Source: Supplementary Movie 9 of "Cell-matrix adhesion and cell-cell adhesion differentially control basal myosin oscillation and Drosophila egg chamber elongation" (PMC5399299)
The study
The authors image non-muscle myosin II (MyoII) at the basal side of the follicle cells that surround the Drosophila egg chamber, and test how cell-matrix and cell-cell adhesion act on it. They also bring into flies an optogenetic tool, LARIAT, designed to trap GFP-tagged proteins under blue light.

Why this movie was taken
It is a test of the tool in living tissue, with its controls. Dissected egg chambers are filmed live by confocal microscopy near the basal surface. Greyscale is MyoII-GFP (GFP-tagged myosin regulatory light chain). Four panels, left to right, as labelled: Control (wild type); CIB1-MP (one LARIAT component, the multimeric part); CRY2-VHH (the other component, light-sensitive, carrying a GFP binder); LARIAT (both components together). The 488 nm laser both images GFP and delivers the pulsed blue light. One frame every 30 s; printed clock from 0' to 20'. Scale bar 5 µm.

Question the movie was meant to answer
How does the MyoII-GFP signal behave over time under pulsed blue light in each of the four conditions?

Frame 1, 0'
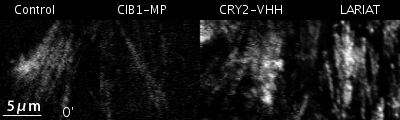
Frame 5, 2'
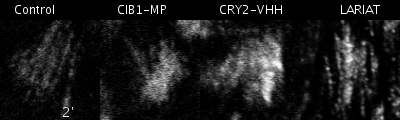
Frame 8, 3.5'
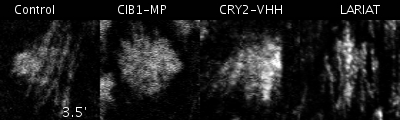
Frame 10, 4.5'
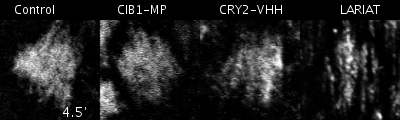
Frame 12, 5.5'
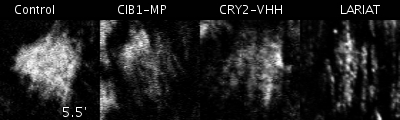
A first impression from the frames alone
Two neighbouring cells appear to hold a stable antiphase over about two cycles. Seen: the upper-left neighbour is bright at 0', again near 6-7', and again near 14-15'. The central plaque is high near 2.5' and 10.5-11' and low near 6.5' and 14', so the neighbour's second and third highs fall in the central cell's lows. Known: basal MyoII cycles are usually described as asynchronous between cells. Inference: repeated alternation looks more like coupling than independent phases, for example through tension at shared junctions or a shared matrix. Two or three coincidences with similar periods could still be chance, and the neighbour is cropped at the panel edge.

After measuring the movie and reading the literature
Neighbouring cells' alternating myosin pulses look like chance
In one fly egg-chamber panel a cell and its corner neighbour do brighten in turn for about two cycles, but their timing drifts, and only 3 of 22 neighbouring pairs were near alternation, about the share (50 of 320) found among cells from separate recordings that cannot influence each other.

Follicle cells load and unload myosin II on their basal fibres every several minutes. The first reader saw a CRY2-VHH cell and its upper-left neighbour pulse in turn and suggested coupling. The decisive tests (five or more cycles, E-cadherin knockdown, border ablation) cannot be run on these 20 min movies.

The alternation is there, in one pair. The centre peaks at 2.5, 11 and 17.5 min with troughs at 6.5 and 14; the neighbour is bright at 0, then peaks at 6 and 15. The correlation is -0.59, and -0.68 after registration. The published trace of the central cell matches mine (Supplementary Fig. 9d). 'Stable' goes too far: the phase difference ranges over 123 degrees and is near antiphase 61% of the time, though many of the other pairs wander more.

The main test compares neighbours with cells that cannot interact. I scored 22 centre-neighbour pairs in three panels here and Movies 10, 12 and 14. Near antiphase are 3 of 22, against 50 of 320 pairs from separate recordings. Phases show no preferred direction (Rayleigh p about 0.72) and the mean correlation is 0.03. Movie 14 has two antiphase neighbours (-0.71, -0.75) and one in-phase neighbour (+0.72) around the same cell. The corner neighbour is more anticorrelated with the central cells of three other recordings than with its own. Nine neighbours were on view in this movie, so one such pair is expected by chance about 31% of the time from the cross-recording rate, and more often in a simulation with a spread I chose.

Three measurements point the other way. Strong anticorrelation occurs in 3 of 22 neighbours against 13 of 320 unconnected pairs. Strong correlation of either sign occurs in 5 of 22 against 37 of 320, but three of those five involve one Movie 14 cell. Phase locking is 0.672 for true neighbours against 0.606 with centres swapped (fraction 0.031, uncorrected); leaving out one recording at a time gives 0.03 to 0.18. These leave room for weak coupling at any phase, not for a general antiphase.

The source paper plots one cell at a time in every figure I opened that shows these movies. A review of this tissue calls the oscillations non-synchronous and the coupling of neighbours unresolved; later work finds the oscillator not tension-controlled. I conclude, by inference, that this pair is the known asynchrony picked out by eye. No mechanism was tested.

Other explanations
(a) Antiphase coupling by junctional tension or shared matrix (about 4%). For: this pair and two in Movie 14; strong anticorrelation 3 of 22 against 13 of 320. Against: antiphase share 3 of 22, no higher than 50 of 320 uncoupled; no mean anticorrelation; no cause was tested. 
(b) Weak coupling at pair-specific phase, or a travelling phase wave (about 13%). For: locking 0.672 against 0.606 (0.031) and excess strong correlations of both signs (5 of 22 against 37 of 320); PMC7174421 mentions 'Myo-II phase waves' as future work. Against: loses strength when some recordings are dropped (up to 0.18), uncorrected, few cells, no direction measurable. 
(c) Focus, drift or crop artefact (about 3%). For: cropped neighbour that changes shape. Against: survives registration and ROI changes; the centre trace matches the published one. 
(d) Effect of CRY2-VHH (under 1%). Against: two similar pairs in wild-type Movie 14 (blue-lit, no LARIAT).

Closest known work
Nearest: PMC7961075 (review; opened, passages). Basal contractions are 'non-synchronous between cells' (citing He et al. 2010) and 'It is still not clear whether oscillations of neighboring cells are coupled'. Same tissue and question; my lack of a preferred phase agrees. What is left as new: only a small count over 22 pairs, with an inconclusive hint of phase locking. 
PMC5865161 (opened, passages; abstract): basal oscillation is biochemical, not controlled by cortical tension; argues against tension coupling; no neighbour phase in the passages found. 
PMC7174421 (opened, passages): supracellular network linking neighbours; phase waves left to future work. 
PMC4759631 (opened, passages): oscillations can run independently of external forces; 'asynchronous' found only for model oscillations. 
PMC11001887 (opened, passages): later-stage pulses; no neighbour phase found. 
PMC4230628 (Koride 2014): tried, not in the open collection. He et al. 2010 known only through the review. 
Amnioserosa and other searches: openings only.

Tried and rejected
ROI, window and drift corrections did not remove the anticorrelation, so a measuring artefact is unlikely. A shared antiphase preference was not found: mean r, mean cosine, Rayleigh, and 3 of 22 against 50 of 320. Higher locking of neighbours was found but not relied on; it is uncorrected and depends on which recordings are kept. LARIAT panel neighbours were left out because common dimming steps dominate (r 0.58-0.86 at zero lag); the left region of the CRY2-VHH panel because it may be the same cell (r 0.74). Drift alone does not refute coupling here: this pair is steadier than most of the 22.

